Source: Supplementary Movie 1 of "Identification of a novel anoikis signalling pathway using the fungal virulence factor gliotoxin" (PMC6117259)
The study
The authors treat cultured cells, mainly the human bronchial epithelial line BEAS-2B, with gliotoxin (GT), a virulence factor made by the mould Aspergillus fumigatus. They ask how the toxin acts on cells attached to a surface and which signalling proteins are involved.

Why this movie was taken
It looks at focal adhesions, the sites where a cell is anchored through integrins to the matrix beneath it. BEAS-2B cells express GFP-tagged paxillin, a scaffold protein on the cytoplasmic side of focal adhesions that recruits focal adhesion kinase. The cells receive 1 µM GT. This is live confocal time-lapse imaging (spinning disk, 37 °C), shown as a single greyscale panel in which brighter means more GFP-paxillin. No second marker or untreated control is shown. The printed clock runs from 00:36 to 15:27, apparently minutes:seconds; the paper does not say exactly how it relates to the moment of GT addition. The two frames supplied carry no scale bar.

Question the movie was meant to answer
Does the distribution of paxillin within the cell, or the cell's shape and attachment, change during GT treatment, and if so when and where?

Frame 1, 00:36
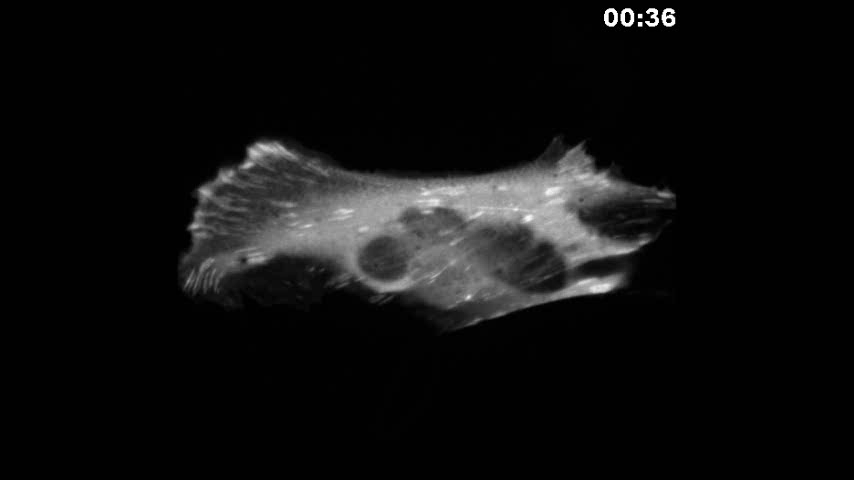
The BEAS-2B epithelium here is strongly spread and still anchored at many sites. In adherent cells generally, integrins grip the matrix, and paxillin gathers on their cytoplasmic tails with focal adhesion kinase and other proteins, linking the grip to actomyosin bundles and to survival signalling. Paxillin exchanges constantly between adhesions and a soluble pool, so GFP-paxillin reports both.

Both pools are visible: elongated streaks mark focal adhesions, over a diffuse cytoplasmic haze. At the broad, fan-shaped end, the streaks sit along the scalloped margin and point roughly outward, as expected of adhesions pulled inward by contractile bundles. Others lie beneath the cell body, and the opposite end is held out in pointed projections. The smooth concave edge between the two ends suggests cortical tension spanning anchored points. The rounded dark areas exclude paxillin and are probably nuclei or vacuoles, or places where the cytoplasm is thin; streaks crossing the largest one fit adhesions on the ventral surface below it. Whether this is one cell or overlapping neighbours is unclear.

The experiment asks whether GT makes paxillin leave these streaks, and whether the margins then let go. Because the timing of GT addition is uncertain, this is a starting state, not a proven untreated baseline.

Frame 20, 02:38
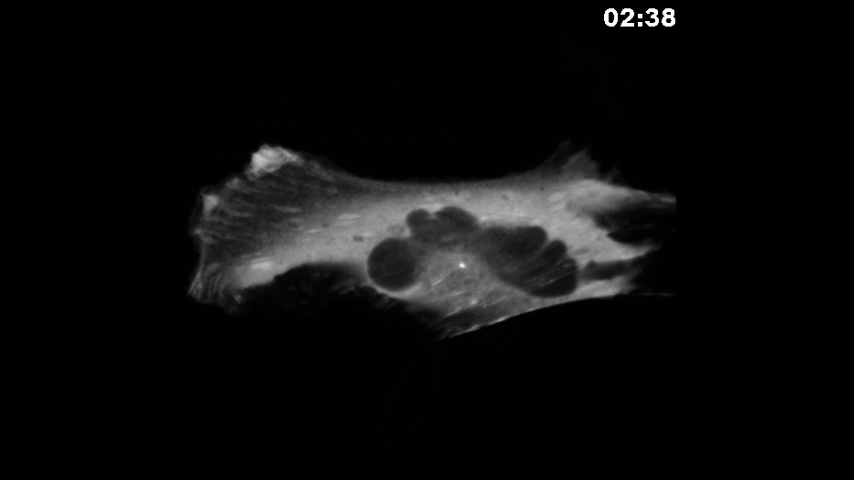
The cell is still anchored, and it probably keeps most of its paxillin in its adhesions. Streaks beneath the thick cell body, and later those in the fan, become fainter against the cytoplasmic haze, but their contrast falls only by about a quarter and none of the groups disappears. Release of paxillin into the soluble pool would look like this. However, the rounded dark compartments sharpen into distinct lobes between 01:08 and 01:38, so the optical plane probably rose, which would blur ventral adhesions, especially under thick cytoplasm. Streaks still crossing the largest compartment and lining the lower edge fit that reading.

The fan's margin changes more convincingly: by 01:38 its orderly, streaked edge gives way to a bright, folded tip and curled edges, while streaks persist just behind. This suggests ruffling, where membrane and cortex lift because nearby anchorage is weak, though ruffling also occurs in healthy cells. The footprint and concave edge persist, so the adhesions still bear tension. No GT effect on adhesions is shown yet.

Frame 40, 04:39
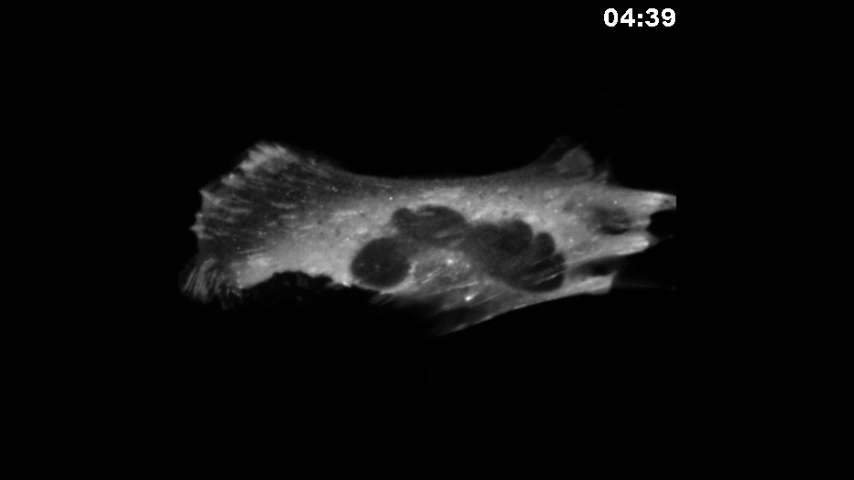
The cell is not detaching: thick, paxillin-rich cytoplasm flows outward into thin sheets it had already spread, rather than winning new ground. At 02:38 a thin sheet with faint paxillin streaks spans the gap between the upper two projections. By 03:38 cytoplasm has filled much of it, leaving a thin patch behind a brighter strip, while the outer margin does not advance and even settles slightly inward. The middle projection becomes a blunt lobe with a paxillin-rich end; the upper one runs beyond the field. Over the same minute cytoplasm also fills part of the thin sheet between the fan and the nearest rounded compartment. Internal pressure or cytoplasmic flow, with local actin-driven ruffling, could do this.

The fan's folded tip flattens later, giving way by 04:39 to a serrated margin with outward-pointing paxillin streaks, so its adhesions persist or re-form. A few small round puncta also appear at that last step.

The rounded compartments creep slightly toward the fan while the concave edge stays put, suggesting the interior moves within an anchored outline. No GT-induced adhesion loss is evident.

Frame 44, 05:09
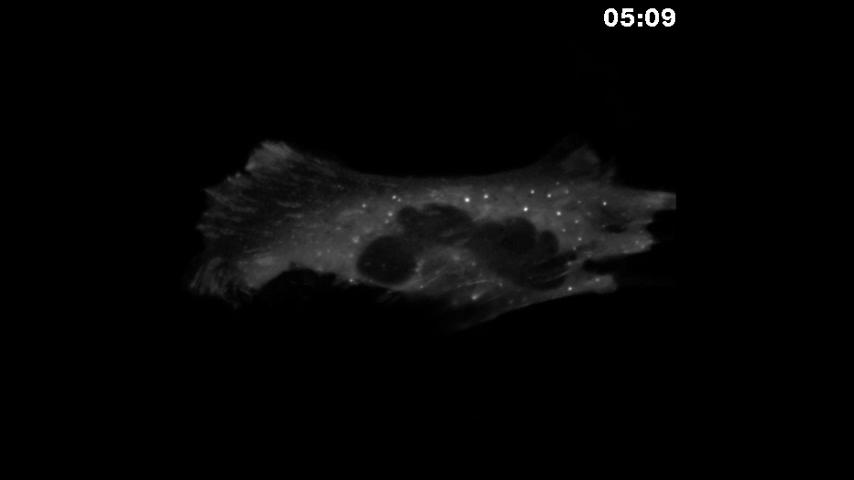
Paxillin has begun to appear in a new form: within this 30-second step, compact round puncta roughly triple in number, from about 11 to 34, scattered through the cytoplasm around the cell body and toward the projections, with few in the outer fan. They do not look like ordinary focal adhesions, which are elongated and aligned with tension. The authors read such bodies as endocytic vesicles carrying paxillin. Paxillin does bind endocytic proteins and associate with vesicles in neurons (PMC5768420), but condensates or aggregates remain possible, and one marker cannot separate these.

The haze and adhesion streaks dim together, both to a little under half, so display rescaling or reduced exposure explains this dimming better than selective loss from adhesions. Streak contrast in the fan is unchanged, so a focus shift is also an unlikely source of the puncta.

Attachment does not visibly change. Paxillin streaks still line the fan, whose margin, like the concave edge and the rounded compartments, keeps its place once the small shift of the whole field is allowed for. At the other end, the thin patch behind the leading strip narrows as cytoplasm fills it.

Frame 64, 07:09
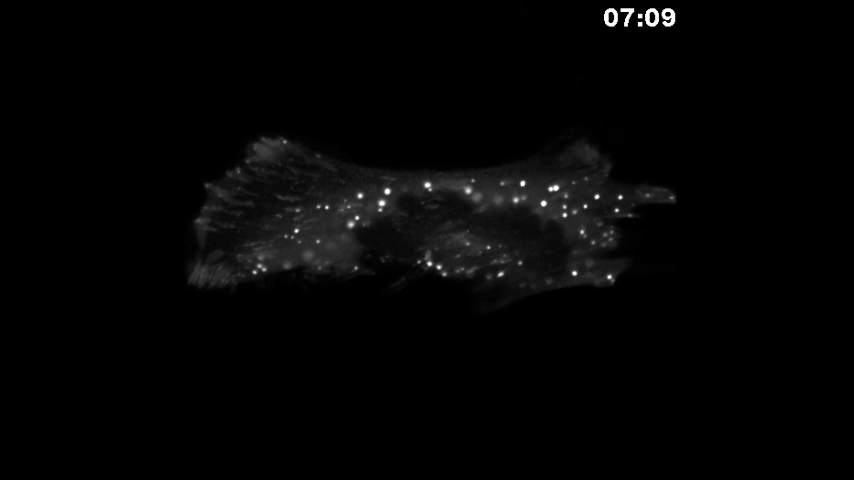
The cell gathers more paxillin into growing round bodies while its adhesions keep theirs. From 05:09 to 07:09 the bodies about double in number, from about 34 to 72, enlarge, and rise from about 2% to 9% of the signal in this plane. The haze falls only modestly, mostly by 05:39, then stays nearly level, and fan streaks become more distinct against it. Recruitment from the soluble pool would fit, with adhesions at least not the obvious source, although brightness scaling and focus prevent a true balance.

Vesicle delivery and fusion, or condensation, could both enlarge the bodies. One close pair above the rounded compartments is replaced by a single larger body between 06:09 and 06:39, suggesting coalescence, but another pair stays separate. GT as the trigger is unproven.

The cell also loses ground locally. Its middle projection draws back slowly into a puncta-rich stub. The bright rim beneath the fan-side compartment is gone by 06:09, and the pointed corner of the lower margin slides toward the projection end by about a tenth of the cell's length. Beneath the largest compartment a thin, dim flap remains. Faint straight streaks persist outside the withdrawn edge, possibly adhesions under very thin membrane or left behind. The fan and concave edge hold.

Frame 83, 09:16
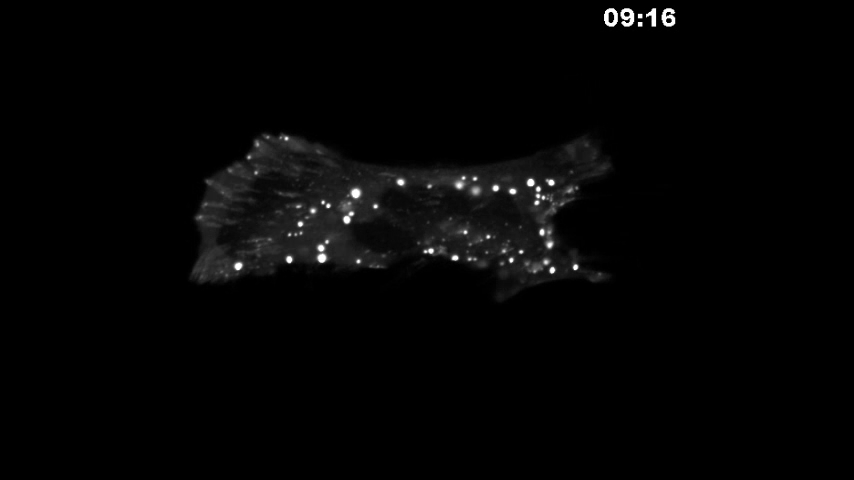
The cell is now losing its hold at the projection end, while the fan stays anchored. The longest projection, which had run beyond the field, shortens sharply by 07:39 and then withdraws more slowly. The middle stub collapses alongside it, about four-fifths of its retreat falling in that same 30-second step, opening a deep bay back toward the dark compartments. The upper lobe holds; the lower projection keeps its tip but thins to a spike. Rapid shortening fits actomyosin recoil once integrin anchors fail. Paxillin streaks persist in the shrunken upper projection, so its adhesions may have slid or regrouped inward rather than dissolved. Streaks along the fan remain, making this selective retraction, not general detachment; ordinary rear retraction would look similar, so GT's role is unproven.

Round bodies keep growing: a close pair near the upper projection gives way to one larger body by 07:39, further supporting coalescence. Their crowding along the bay probably reflects cytoplasm being drawn in. Their blurring at 08:45 and sharpening at 09:16 suggests focus drift, so brightness alone cannot measure continued accumulation.

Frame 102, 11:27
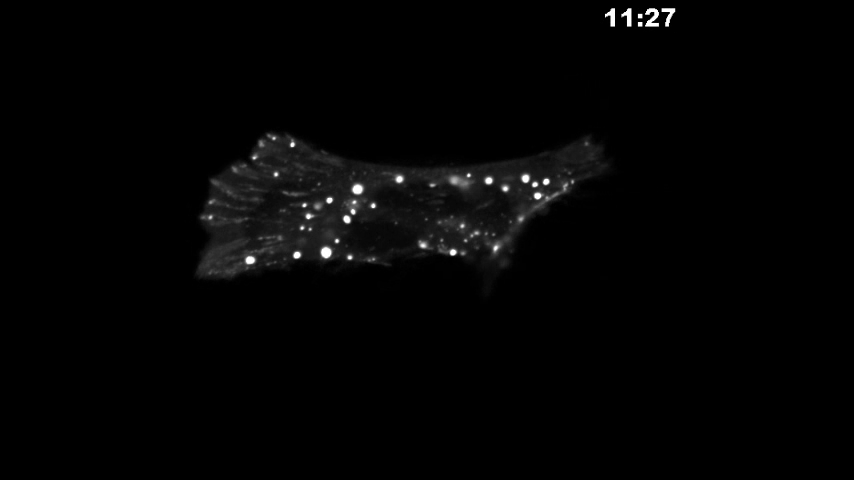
The cell now loses its lower anchor at the projection end and pulls that side into a single taut edge. The lower projection holds at 09:56 but is gone by 10:27, its margin recoiling by up to about a fifth of the cell's length. The bay opens into a slanted border running from the upper projection to the older pointed corner of the lower margin, which stays in place as a dim tail; the border then changes more slowly. Such an abrupt step fits tension overloading the last adhesions, with actomyosin then straightening the cortex. Paxillin lines the new border, probably in regrouped adhesions or compacted cortex. Several round bodies there vanish or blur as the rim collapses, so it may have lifted out of focus; dissolution is not shown.

The fan's margin hardly moves, and its paxillin streaks look sharper by 11:27, with compact bright spots at several streak tips. That end therefore still resists the pull. Round bodies keep coalescing, with a cluster near the upper projection becoming one by 10:57 and a pair near the fan's lower edge becoming one larger body by 11:27. This favours liquid-like condensates or fusing vesicles over rigid aggregates.

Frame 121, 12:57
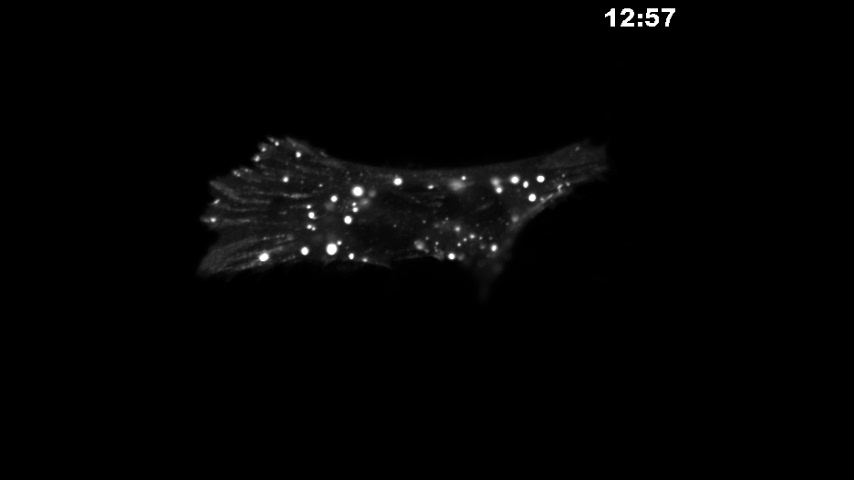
The cell has nearly paused in its retreat: most of its outline barely moves while its contents are drawn inward under tension. Round paxillin bodies from the fan and the upper projection move toward the cell body by about 1-2% of the cell's length, whereas the outer margins mostly move less. The exception is a notch between the fan's middle and lower tips, which deepens as the membrane sinks between anchored points. Contractile, actomyosin-driven flow within a still-anchored outline would probably do this.

Paxillin streaks in the fan persist, dim at 11:57 and then appear longer and sharper by 12:57. Because the bodies above the compartments sharpen and blur in the opposite sense, this is partly the optical plane rising and falling, though adhesions sliding or elongating under load, or thinning cytoplasm above them, could contribute. The same focus change makes the corner tail and nearby bodies clearer at 11:57 and fainter at 12:57; the tail itself keeps its place, so it probably still holds the substrate.

No fusion is clear now, and one pair merely blurs into a single smudge, so some earlier apparent coalescence may be overstated.

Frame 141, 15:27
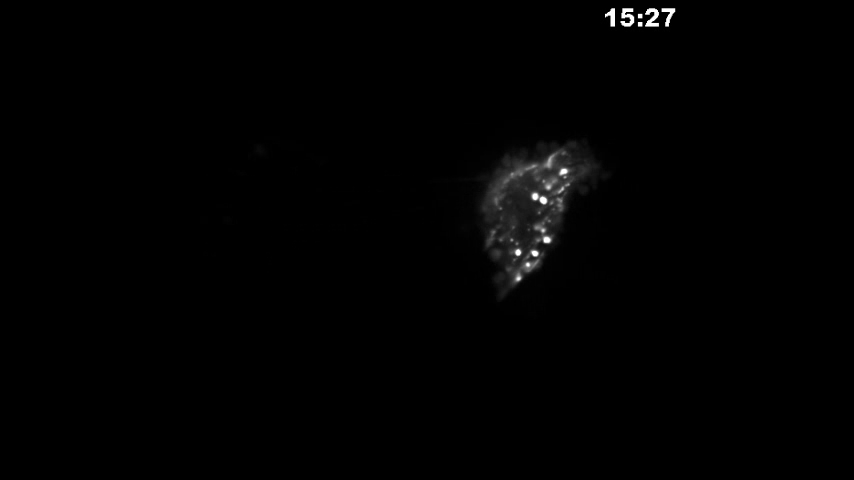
The cell loses its fan-side anchorage in one abrupt step and recoils toward the projection end. The fan creeps inward until 13:57, most clearly at its lower lobe, then collapses by 14:27: its margin travels more than half the cell's length and the footprint falls by more than half, after which shrinkage is slower. Paxillin streaks still line the fan at 13:57, so adhesions fail without obvious prior paxillin loss. Almost no paxillin stays on the vacated substrate apart from faint traces and a thin retraction fibre, suggesting rupture mainly at the integrin–matrix bond, or very rapid disassembly. Overloaded anchors giving way in succession under actomyosin tension would fit; in detaching HeLa cells, partial adhesion loss triggers contractility that removes further adhesions (PMC10165398).

The projection end still holds: its border, lined with paxillin streaks, bulges outward, and the pointed lower tip keeps nearly its place. Dim rounded protrusions around the margin from 14:27 look like blebs, implying cortical contraction and pressure. Blebbing accompanies both rounding and apoptosis, so anoikis is unproven. Only about a third of the paxillin bodies remain visible, probably because the rounding cell lifts many out of the plane. One touching pair stays separate, weakening the liquid-like reading. Partial detachment is clear; without a control, GT as its cause is not.

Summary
Focal adhesions hold a spread epithelial cell against its own contractility: integrins grip the matrix, and paxillin helps link them to actomyosin and to survival signalling. At 00:36 paxillin lines the fan and lies in streaks beneath the body, over a soluble haze. Until 04:39 the cell stays anchored, ruffles and fills existing thin sheets with cytoplasm; the slight fading of streaks was probably mostly focal. From 05:09 paxillin appears in round bodies, which double in number and rise from about 2% to 9% of the in-plane signal by 07:09, while adhesion streaks remain. The projection end then gives way: the middle projection draws back slowly from about 05:09 and collapses with the longest by 07:39, and the lower one is lost by 10:27, leaving a taut border. After a near-pause around 12:57, the fan's lower lobe slips and the whole fan collapses between 13:57 and 14:27, its streaks present until then. By 15:27 the cell is compact, apparently blebbing and still held at the projection end. Contraction overcoming weakening integrin anchorage, probably region by region, would explain this sequence.

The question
Partly answered. Paxillin distribution, cell shape and attachment all change on this clock. Paxillin gathers in cytoplasmic bodies from 05:09, but the abrupt dimming of the haze at that step affects adhesions equally, so it is mainly display scaling or exposure; only a modest later loss of haze could feed the bodies. Frames from 07:39 to 10:27 show retraction at the projection end; 13:57, 14:27 and 15:27 show the fan's loss and incomplete detachment. The authors describe paxillin moving from adhesions into endocytic vesicles, with rounding and detachment after 14-18 minutes. The collapse at 14:27 fits that time if the clock starts near GT addition. However, the movie does not show paxillin leaving the fan's adhesions before they fail, and no membrane marker identifies vesicles. With one field and no untreated control, it cannot establish that GT caused these changes.

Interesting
First, round paxillin bodies precede major retraction and become larger, some apparently by merging. Endocytic vesicles are the authors' reading; paxillin associates with endocytic vesicles in neurons (PMC5768420) and is sorted to autophagosomes in breast cancer cells (PMC5458201). Condensates are a rival: tensin-1 condensates that form as adhesions disassemble recruit paxillin (PMC13396368). I am confident the bodies form, but not of their nature or relevance. Untreated and GFP-only controls, endogenous paxillin staining, membrane and endosome markers and photobleaching recovery would help.

Second, paxillin streaks survive until the fan fails, and little paxillin remains on the vacated substrate. Rupture between integrin and matrix, perhaps after loss of integrin affinity, is plausible; confidence is moderate, since 30-second sampling could miss rapid disassembly. Faster TIRF imaging of paxillin with integrin, active-integrin staining and traction-force microscopy, with and without myosin inhibition, would test it.

Third, dim rounded protrusions surround the recoiled cell from 14:27. They are probably blebs from cortical pressure, but whether they reflect mechanical rounding or early apoptosis is open. Membrane and myosin markers, a caspase reporter, annexin V and longer imaging would distinguish these.

